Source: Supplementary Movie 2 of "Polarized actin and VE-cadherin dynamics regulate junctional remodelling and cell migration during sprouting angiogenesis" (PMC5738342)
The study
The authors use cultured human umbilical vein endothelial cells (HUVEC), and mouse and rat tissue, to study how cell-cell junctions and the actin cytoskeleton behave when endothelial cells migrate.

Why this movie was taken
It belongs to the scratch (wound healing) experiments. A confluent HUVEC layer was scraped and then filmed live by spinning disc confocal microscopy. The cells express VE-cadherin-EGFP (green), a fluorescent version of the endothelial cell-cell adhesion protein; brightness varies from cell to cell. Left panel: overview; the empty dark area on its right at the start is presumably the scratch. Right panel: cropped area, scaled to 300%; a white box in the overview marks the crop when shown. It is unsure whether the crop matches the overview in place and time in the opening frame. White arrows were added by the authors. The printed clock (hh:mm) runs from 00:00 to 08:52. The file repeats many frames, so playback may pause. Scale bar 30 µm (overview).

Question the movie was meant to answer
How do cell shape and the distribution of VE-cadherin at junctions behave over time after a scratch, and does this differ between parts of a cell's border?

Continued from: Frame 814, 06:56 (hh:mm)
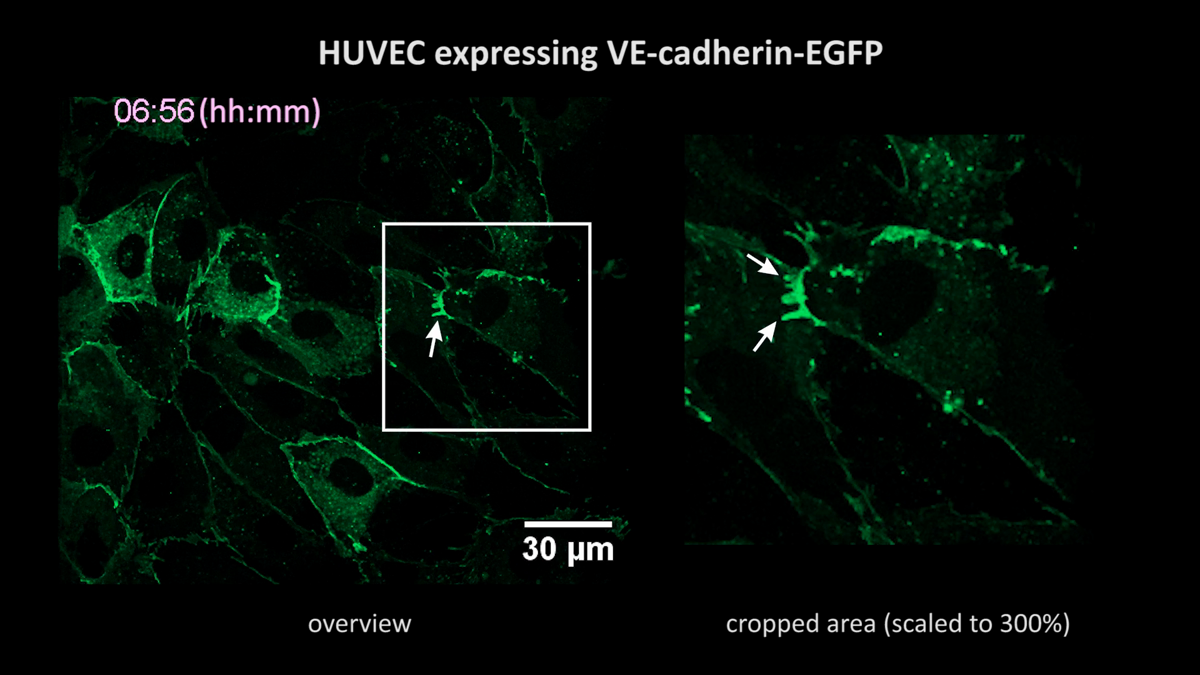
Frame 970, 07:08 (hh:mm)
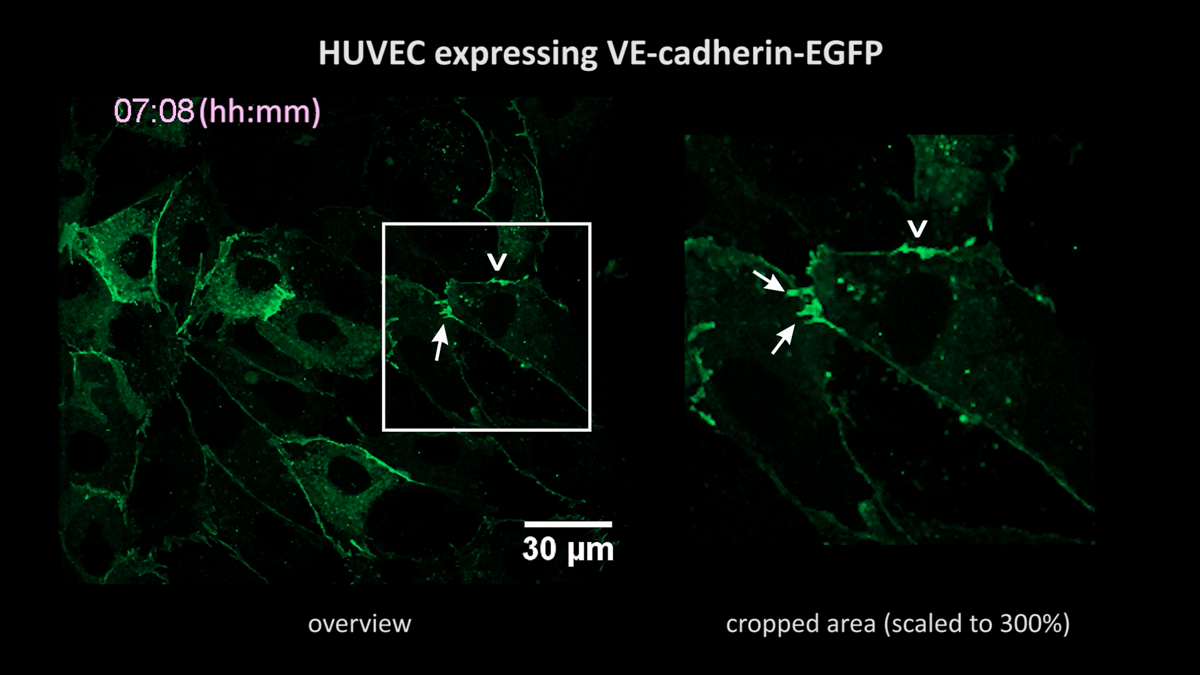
The dim edge cell keeps moving forward while its rear contact, instead of releasing, resolves into separate teeth. Its nucleus advances about 4 µm, nearly all by 07:04, then pauses. Over the same 12 minutes the forward boundary of the VE-cadherin plate moves about 2 µm, but the furthest tooth tip only about 1 µm, so the fast retraction has ended. The bright bar opens into rearward prongs, probably adhesions held along actin bundles under opposing pull.

The upper lateral border meanwhile straightens. A thin VE-cadherin line now joins the three-cell corner to the remaining bright patch, and that patch (arrowhead) shortens from about 11 to 7 µm as its rear end moves forward. The patch lies under the base of the cell above, which narrows at the same time, so it may mark where that neighbour's trailing end is still held. Loss of the wide contact and stretching of what remains could together turn overlap into a linear junction. The lower border also stays thin and straight.

The pattern recurs one row back: the follower's own toothed rear border moves forward into the crop.

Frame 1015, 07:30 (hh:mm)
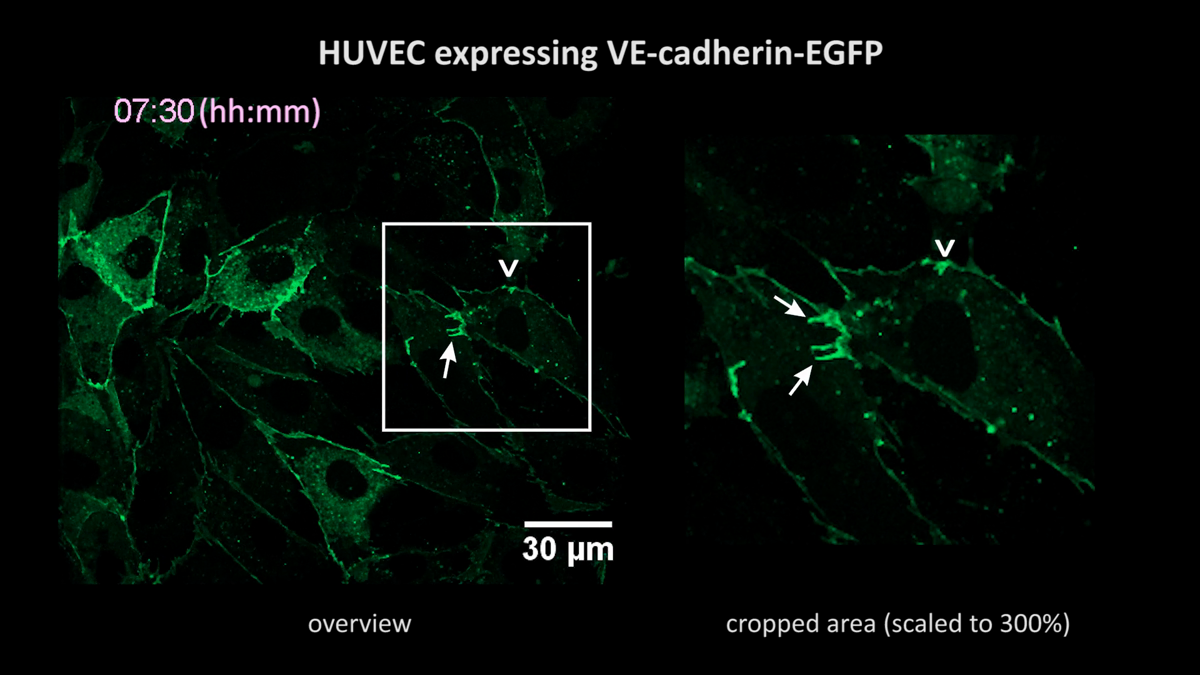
The dim edge cell resumes whole-body migration while its rear stays anchored through a growing set of VE-cadherin prongs. Over 22 minutes its nucleus advances about 7 µm, and the arrowed rear contact travels a similar distance, so the rear now keeps pace. The prongs lengthen from roughly 3–4 to 5–6 µm, and the lower pair becomes nearly parallel, joined in front by a curved bar. Actin bundles pulling on both sides probably align the cadherin, although membrane tethers stretched as the cell leaves could look similar.

On the upper lateral border, the arrowhead patch shrinks from about 7 to 4 µm beneath the withdrawing tail of the cell above, which stays joined to it by a faint veil of membrane. A thin line extends on both sides. Behind the patch it is a junction; ahead of it no labelled cell is visible on the far side, so that stretch may be free margin rather than matured contact. At the three-cell corner, the dense patch opens into thin spikes. The lower border stays narrow but becomes more beaded and jagged, perhaps as tension falls.

One row back, the follower's toothed rear moves about 6 µm forward and condenses into a short, smoother bar, so rear teeth again prove temporary.

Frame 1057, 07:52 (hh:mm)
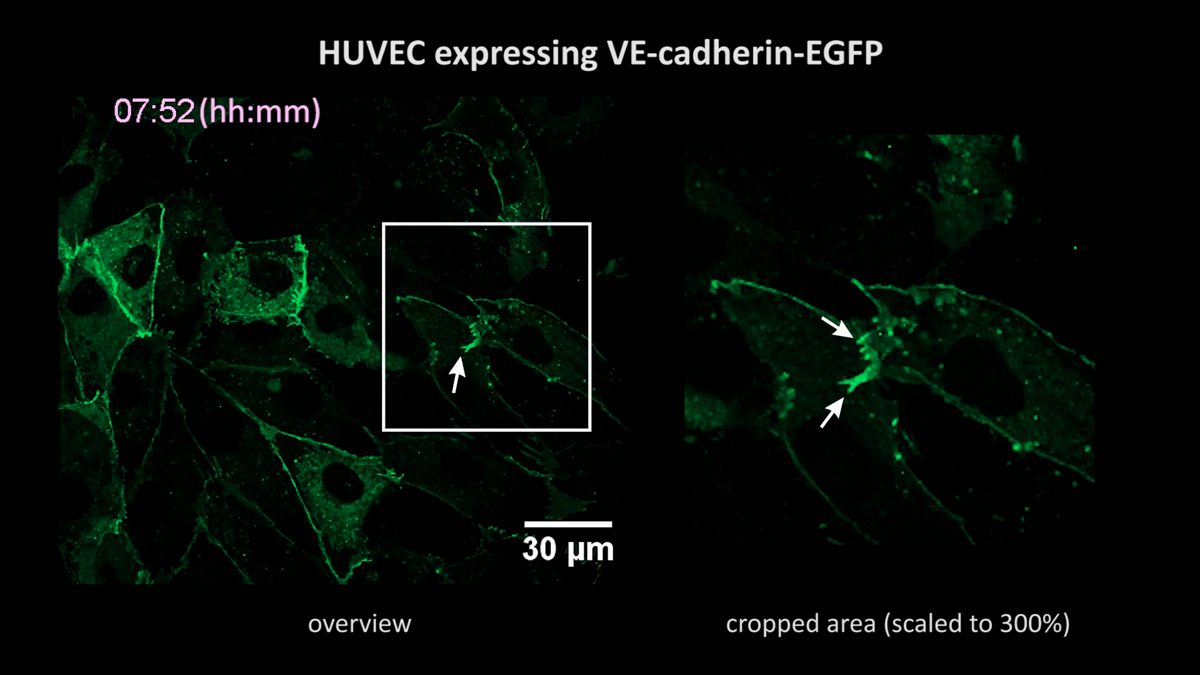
The dim edge cell keeps pulling forward while its rear junction is carried along and compacted rather than released. Its nucleus advances about 9 µm. The arrowed prongs lengthen and shorten on the way, still forming a long pair at 07:48 before drawing in by 07:52 to a bright curved bar with short teeth and one tapered prong. Repeated loading and slipping of actin-anchored VE-cadherin probably explains this; purely passive tethers would be less likely to recover.

The upper border does not simply settle into a line. Its arrowhead patch had nearly collapsed, but from about 07:44 a toothed VE-cadherin plate, about 9 µm long, re-forms inside the smooth line, at the foot of the neighbour's faint tail. A small protrusion by either cell could create this new overlap without opening the junction. The lower border stays thin and straight.

One row back, the follower moves forward too: its upper border smooths, while its compact rear bar breaks up into a serrated band. Farther back, the bright perinuclear cell shortens into a square with little nuclear advance, and its front against the upper follower is now a flat VE-cadherin band.

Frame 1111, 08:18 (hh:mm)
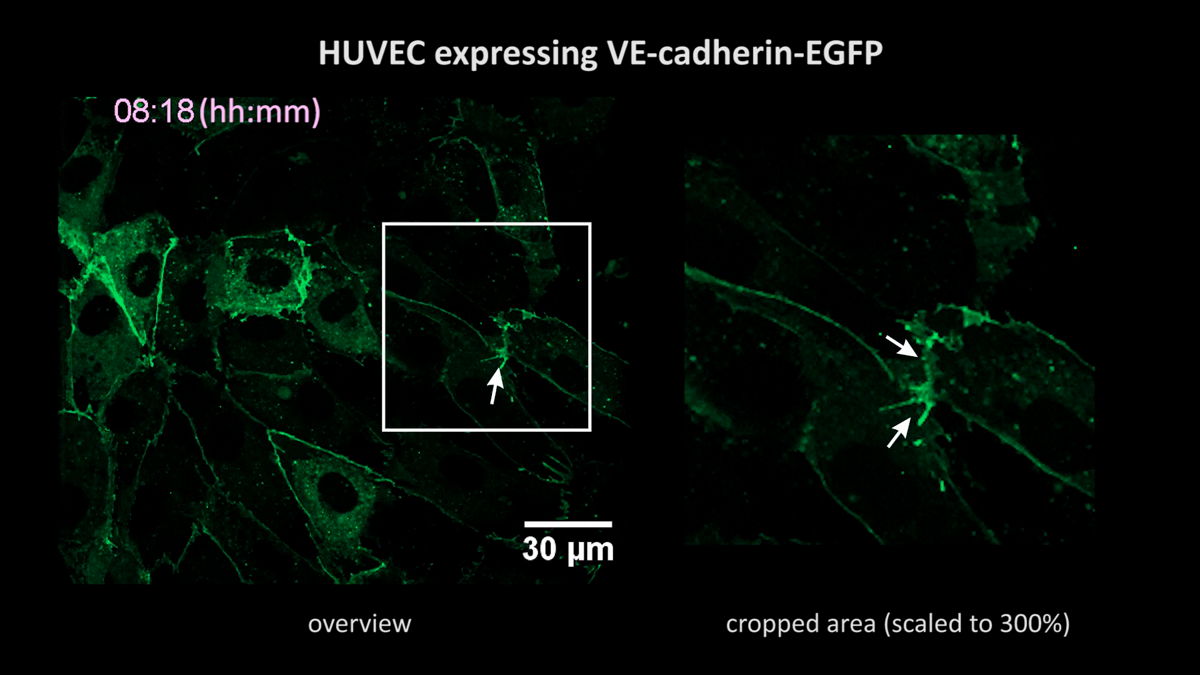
The dim edge cell surges forward and lengthens while still pulling its follower along, and their rear junction keeps splitting and recombining its teeth. Over 26 minutes its nucleus moves about 15 µm but the arrowed contact only about 11 µm, so the rear lags behind the cell body and the distance between them grows. The curved VE-cadherin bar first draws out one stout prong, about 7 µm long by 08:00. A fan of short fingers opens beside it by 08:04, then one thin, long prong remains by 08:14 while the others gather into a spiky cluster. This turnover within minutes fits adhesions repeatedly loaded by actin bundles, yet the cells never visibly part.

The upper border departs further from a simple line: its plate persists and gathers at the foot of the neighbour's tail, and from 08:04 the line near the three-cell corner becomes jagged, probably from renewed protrusion by either neighbour. The lower border stays narrow, with small transient spikes.

One row back, the follower's serrated rear border thins to a mostly smooth line and moves about 5 µm forward as the next cell advances. The bright perinuclear cell stalls, and its flat front band becomes ragged.

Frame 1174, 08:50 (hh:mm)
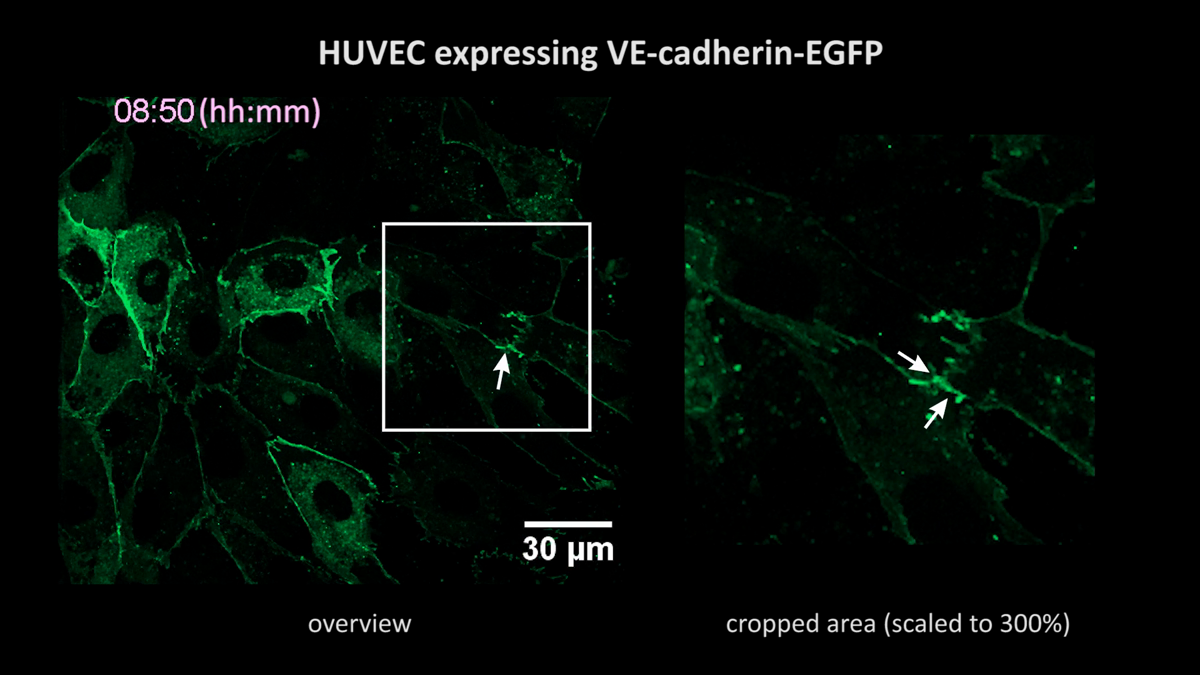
The dim edge cell keeps its follower attached, but their rear contact now divides into a row of separate teeth. The arrowed VE-cadherin fan is still joined at 08:22, becomes a zigzag by 08:28 and breaks into distinct segments around 08:40, ending as roughly parallel short fingers while the contact moves about 4–6 µm forward. Adhesion is probably concentrated where opposing actin bundles pull. Membrane between teeth may still touch without much cadherin, so the gaps need not be holes.

The upper border resolves into a line as the cell above withdraws its tail. Tail and patch remain in contact; the patch condenses to a compact spot and by 08:28 to two short bars at the tail's tip. The tail then thins to a strand, leaving three narrow VE-cadherin lines meeting at a corner by 08:50. No labelled cell is visible on the strand's wound-facing side, so it may be a retraction tether beside open space rather than a finished change of neighbours. The lower border stays thin. Remodelling thus concentrates where the trailing end of a cell leaves a neighbour, here at two contacts.

Elsewhere, the bright perinuclear cell ends its stall: its nucleus advances about 6 µm behind a re-extended, toothed front, while the upper follower ahead of it moves about 9 µm.

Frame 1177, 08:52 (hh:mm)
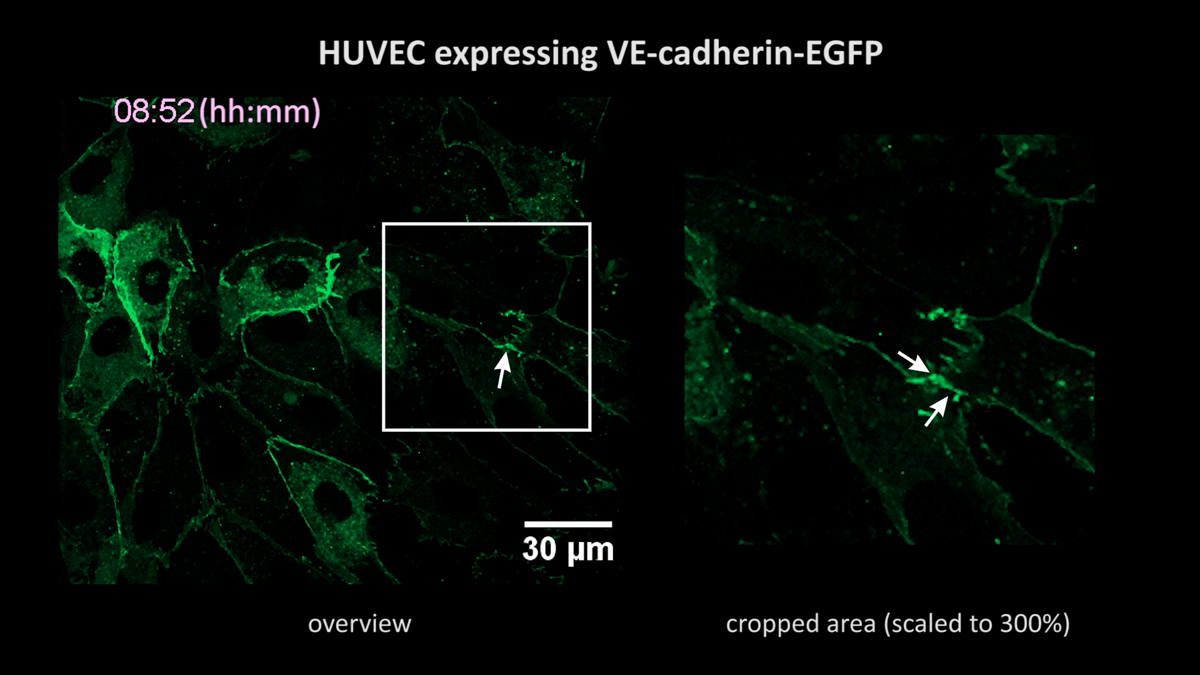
The dim edge cell ends the movie still coupled to its follower, with no clear advance in these last two minutes. The VE-cadherin teeth at their rear contact keep nearly the same positions and spacing, and the thin strand and borders meeting at the upper corner also hold. The adhesions therefore outlast a single two-minute step, while their overall pattern turns over across several to tens of minutes. Cytoplasmic puncta do change position, probably as carriers of internalised or newly made VE-cadherin.

One row back, the follower's rear border shows a dim stretch of about 2–3 µm beside the bright cell behind it. This may be early loosening or thinning, but one frame cannot establish a break.

Over nearly nine hours, these cells migrated without visible lasting separation: rear contacts repeatedly formed plates and teeth, whereas lateral borders more often stayed linear, with exceptions. The typical VE-cadherin signal on dim cells' borders also ended about a quarter lower than at the start. Opposing actin pull remains inferred, since actin is not labelled.

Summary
HUVEC migrate as a linked sheet because VE-cadherin bonds, coupled through catenins to actin, can rearrange locally while neighbouring contacts hold. At 00:00 the polygonal cells share mostly narrow, linear junctions. Edge cells then elongate into the wound, and by 01:44 their rears and followers move too. Borders between cells travelling side by side mostly stretch into lines, while rear contacts form plates and teeth. The typical VE-cadherin signal on dim cells' borders ends about a quarter below its start, while bright cells lose only about a tenth, as expected if elongation spreads cadherin over longer borders. Between about 04:32 and 06:20, followers also slide along the wound, reorienting their shared borders without visible opening.

The live crop shows one rear contact in detail. Its VE-cadherin plate widens by 06:36, compacts by 06:56 as the rear retracts, and splits into prongs by 07:30. The prongs regroup repeatedly and end as separate teeth at 08:52, with no lasting separation seen. Protrusion probably creates the overlaps, and opposing actomyosin pull probably draws out the teeth. Neither actin nor force was measured here; other work describes Arp2/3-driven junctional lamellipodia that leave VE-cadherin plaques, large at cell poles and small at lateral borders, and that form where cadherin is diluted [PMC7815704].

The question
The movie answers this partly. It clearly shows cells changing from polygonal (00:00) to elongated (03:32, 07:30), and VE-cadherin from mostly continuous lines to position-dependent patterns. Rear contacts carry broad plates, then prongs and teeth (06:36, 07:30, 08:52), whereas the departing cell's lower lateral border stays thin. The difference is a tendency: the upper border is patchy at 06:36, nearly linear at 07:30, plated again from about 07:44 and linear by 08:50, though from about 07:08 its patches lie under the trailing tail of the cell above. A rear border one row back also becomes smooth by 08:18. One detailed cell, without an actin label, cannot establish generality or mechanism, and new cells entering the field limit the dilution estimate. The crop is a still before 06:20.

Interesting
First, the bright elongated edge cell hardly advances after 05:24, and its nucleus lies about 5 µm farther back at 08:52 than at 07:30, while dim cells continue. High VE-cadherin-EGFP might hinder migration, and the same study reports that strong overexpression blocks VEGF-induced elongation. Yet the equally bright perinuclear cell carries its nucleus nearly 20 µm toward the wound between 05:24 and 08:50, so crowding or position may matter more. Confidence is low. Speed could be compared with expression level, including endogenously tagged cells.

Second, rear teeth reorganise within minutes while the contact travels with the cell, even when, between 07:52 and 08:18, the nucleus runs about 15 µm and the contact only about 11 µm. Confidence is high for the turnover, moderate for repeated actin loading. Dual-colour actin imaging, laser cutting of bundles and myosin inhibition would test this; mosaic colours and z-stacks would show which cell overlaps which.

Third, the plates on the upper border sit at the foot of a neighbour's withdrawing tail, and the last one condenses around 08:18–08:34 as that tail thins to a strand. What looks like an exception on a lateral border may therefore be another cell's rear contact. Confidence is moderate for the position, low for cause. Scoring plates by the direction of both partner cells, and cutting the tail, would test this.

